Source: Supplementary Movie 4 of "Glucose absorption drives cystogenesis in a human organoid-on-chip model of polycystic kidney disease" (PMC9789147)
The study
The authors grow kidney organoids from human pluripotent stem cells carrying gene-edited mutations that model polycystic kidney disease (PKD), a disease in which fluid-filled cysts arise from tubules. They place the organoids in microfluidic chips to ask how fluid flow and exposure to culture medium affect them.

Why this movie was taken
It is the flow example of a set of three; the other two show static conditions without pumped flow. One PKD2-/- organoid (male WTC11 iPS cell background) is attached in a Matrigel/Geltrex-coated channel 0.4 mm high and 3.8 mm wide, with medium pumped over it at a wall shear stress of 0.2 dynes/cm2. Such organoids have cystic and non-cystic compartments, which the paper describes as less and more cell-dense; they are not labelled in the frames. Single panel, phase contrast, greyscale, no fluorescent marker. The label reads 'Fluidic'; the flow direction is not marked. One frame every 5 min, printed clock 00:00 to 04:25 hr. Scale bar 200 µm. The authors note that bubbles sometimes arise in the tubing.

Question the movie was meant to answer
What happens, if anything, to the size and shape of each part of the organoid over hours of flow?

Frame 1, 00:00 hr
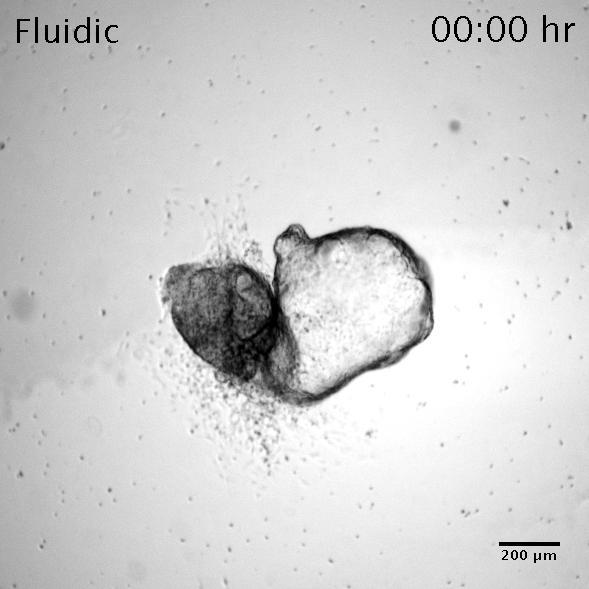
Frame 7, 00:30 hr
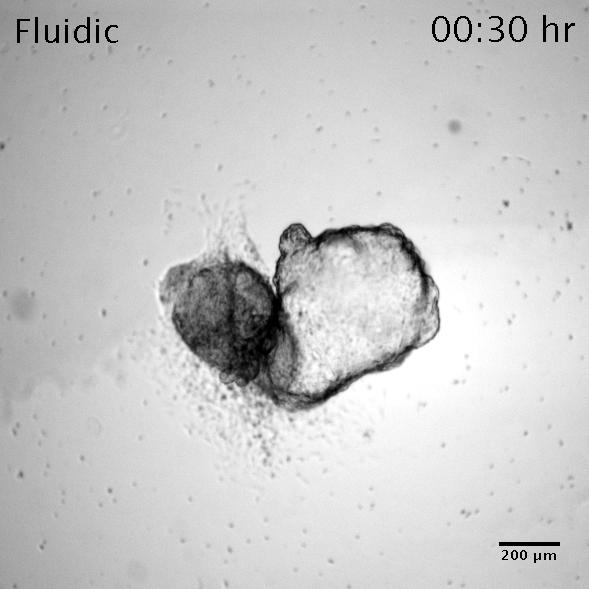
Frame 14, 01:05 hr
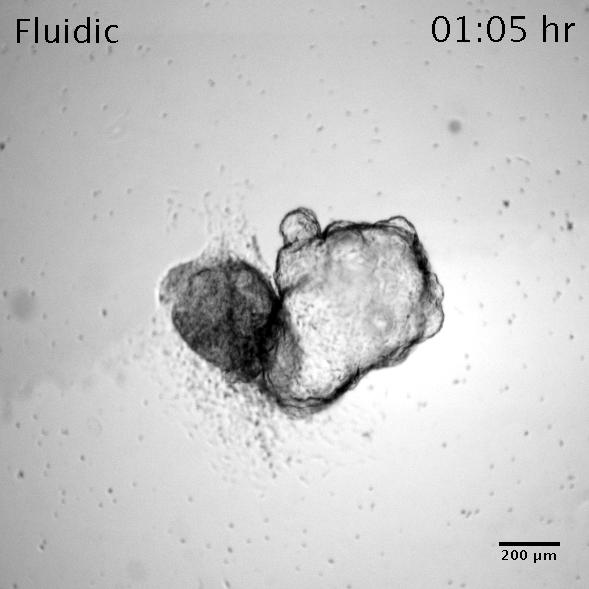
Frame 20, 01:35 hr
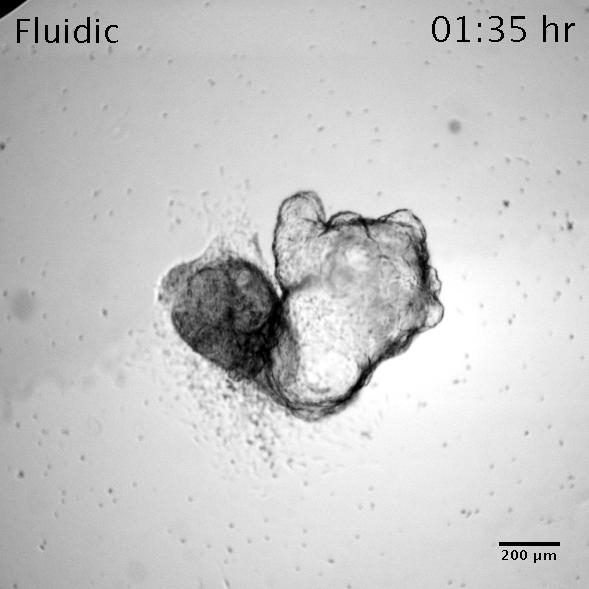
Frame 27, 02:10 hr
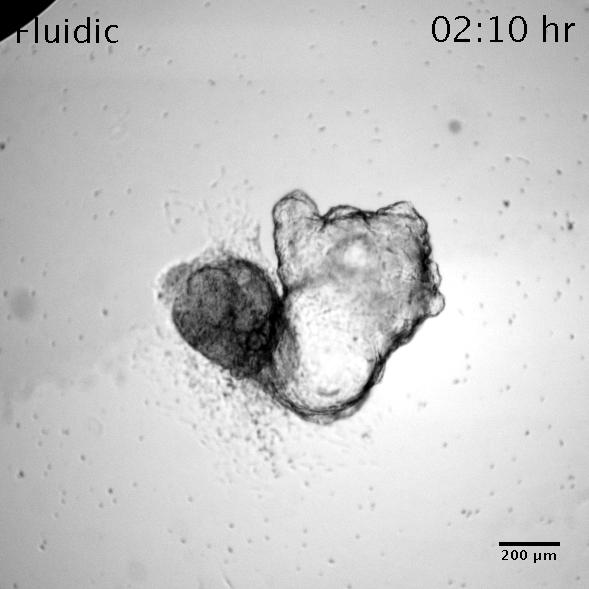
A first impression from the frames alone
Cyst may pass through one slow taut-slack-taut cycle rather than filling steadily. Frames: at 00:00 the lumen is clear, the contour smooth, and a blurred crescent of wall lies just beyond the sharp far wall. Over 15-30 min the crescent disappears, the edge scallops and the upper lumen turns mottled. From about 03:45 a blurred bulge reappears beyond the same stretch of wall, and by 04:25 the upper lumen is clear again. The notes treat these as separate events. Inference: a dome standing above the focal plane may have slackened early, so its roof folded and its footprint spread, and then refilled. Early gain in projected area could then be flattening, with true volume gain coming later. In other systems, closed epithelial lumens can cycle through leak or rupture and refilling. No rupture is seen here, and focus drift in the first 15 min is a competing explanation.

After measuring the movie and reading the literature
Cyst outline grows unevenly; one wall dents, recovers
In one fluid-filled kidney-organoid cyst the outline grew at all 53 steps, but one stretch of its far lower edge drew back by up to about 70 µm and then mostly returned; whether the wall went slack, or was simply carried sideways as neighbouring parts filled, was not tested.

The reader saw a PKD2-/- cyst go from smooth and clear to scalloped and mottled, then clear again with a new bulge, and proposed that the whole cyst slackened and refilled. The tests that would settle this, height, volume, lumen exchange and wall motion in the tissue's own frame, are missing, and all that follows rests on one cyst.

The visible parts do not share one clock. The blurred crescent vanishes by frames 5-6 while contrast of fixed debris and floor cells falls 12-18% and then settles, so its loss cannot be separated from focus. The mottling is different: only 14% of the upper-lumen dimming happens then, and the minimum comes at frame 28. The late bulge grows under stable focus.

A whole-cyst slack phase predicts a smooth wall at the end and general loss of tension. Instead the wall stays beaded, blisters bulge outward, and the lower lumen clears while the upper dims. Projected area rises at 53 of 53 steps, about 1.5-fold, fastest at frames 14-17. Movie 3 shows what a collapse looks like: 25% of organoid mask area lost in two frames.

Something does reverse. With focus steady, the lower-right edge draws in by up to 68 µm between frames 8 and 26 and then returns 51 µm, while the dent travels upward. However, nearby tissue also moves upward 9-11 px per tracking interval, so part of this is a sloping wall carried past a fixed point. Texture tracking gives strong early growth of the lower zone beside modest shrinkage on the right, but control floor cells err by up to 10%, the upper-left patch grows when it should slacken, and the right patch shrinks when it should refill. I infer uneven, lobe-by-lobe enlargement; exchange of fluid or tension between lobes is untested.

The cyst's equivalent diameter exceeds the 400 µm channel height, so flattening and contact could change clarity, and flattening at constant volume is not excluded. The bubble enters view only after the dent and dimming begin. The full sequence was seen in 0 of 4 other movies; the early blistering recurs in Movie 1, again during a focus change.

The paper reports breath-like expansion with rapid constriction under flow and suggests rupture. What remains new is a slow local retreat and return with no fall in total area. Hydra spheroids and chick airways show related lumen mechanics. This is a modest variant that volumetric imaging would decide.

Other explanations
1. Whole-cyst taut-slack-taut cycle with early flattening, about 15%. FOR: upper lumen dims and clears; edge draws in up to 68 µm and returns; right-patch texture shrinks about 21% over frames 6-31. AGAINST: area grows fastest in the 'slack' phase, the lower lumen clears while the upper dims, blisters bulge outward, and the wall is still scalloped at the end. Height was not measured, so not excluded.

2. Sideways carriage: the sloping wall and its notch are carried upward with the tissue, without any slackening. Compatible with the best explanation and a direct rival to its 'unloading' part. FOR: 9-11 px upward tissue motion there and the notch travels the same way. The deciding test, wall position in the tissue's own frame, was not run.

3. Focus change alone, about 5% for the whole sequence, but the likely main contributor to early crescent loss. AGAINST: 86% of the dimming, the dent and the late bulge come after focus settles.

4. Channel contact as the dominant cause of clear versus mottled areas, about 15%. FOR: equivalent diameter 580-710 µm in a 400 µm high channel, so the cyst must be flattened (inference). Contact is not visible.

5. Bubble. Enters at frames 18-19; dent begins by frames 11-15 and dimming earlier, so it does not start them when in view; later effects and unseen pressure changes are untested.

6. Rupture. Movie 3's collapse loses 25% of organoid mask area in 2 frames; nothing like it occurs here.

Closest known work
Nearest, opened: PMC9789147 (source). Same system; reports whole-cyst area cycles with fast constriction. Left as new: a slow, local edge retreat and return while total area never falls, in 1 cyst.

PMC8664257 (Hydra spheroids; opened, passages): osmotic inflation, rupture at a critical stretch, deflation, refilling. Same general idea; differs in rupture and whole-body deflation.

PMC9536751 (chick airway; opened, passages): lower luminal pressure promotes epithelial buckling, higher tension suppresses it. Supports slack-to-fold in principle; different tissue and time scale.

PMC11999871, PMC12238380, PMC8445475 (lumen mechanics, fusion and fluid exchange): abstracts only, not opened. None describes a travelling dent in an inflating PKD cyst in the text seen. Eight searches only.

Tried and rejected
Simple threshold masks leaked through the thin wall; the next was clipped at the top; both were replaced. The clipped mask showed small late area dips that the replacements do not show. The lobe split is an arbitrary line. The outline scallop index stayed flat and missed visible blisters. Mean crescent width and edge blur width did not resolve the crescent. Fixed-window flow divergence gave a broadly similar pattern but mixes material; tracked patches are preferred, though upper-left and late right patches disagree with a clean see-saw. One script returned no output. Radii at 0 and +80 deg pick up debris and are not used. Not run: tissue-frame wall tracking, and the same radius analysis in other movies.

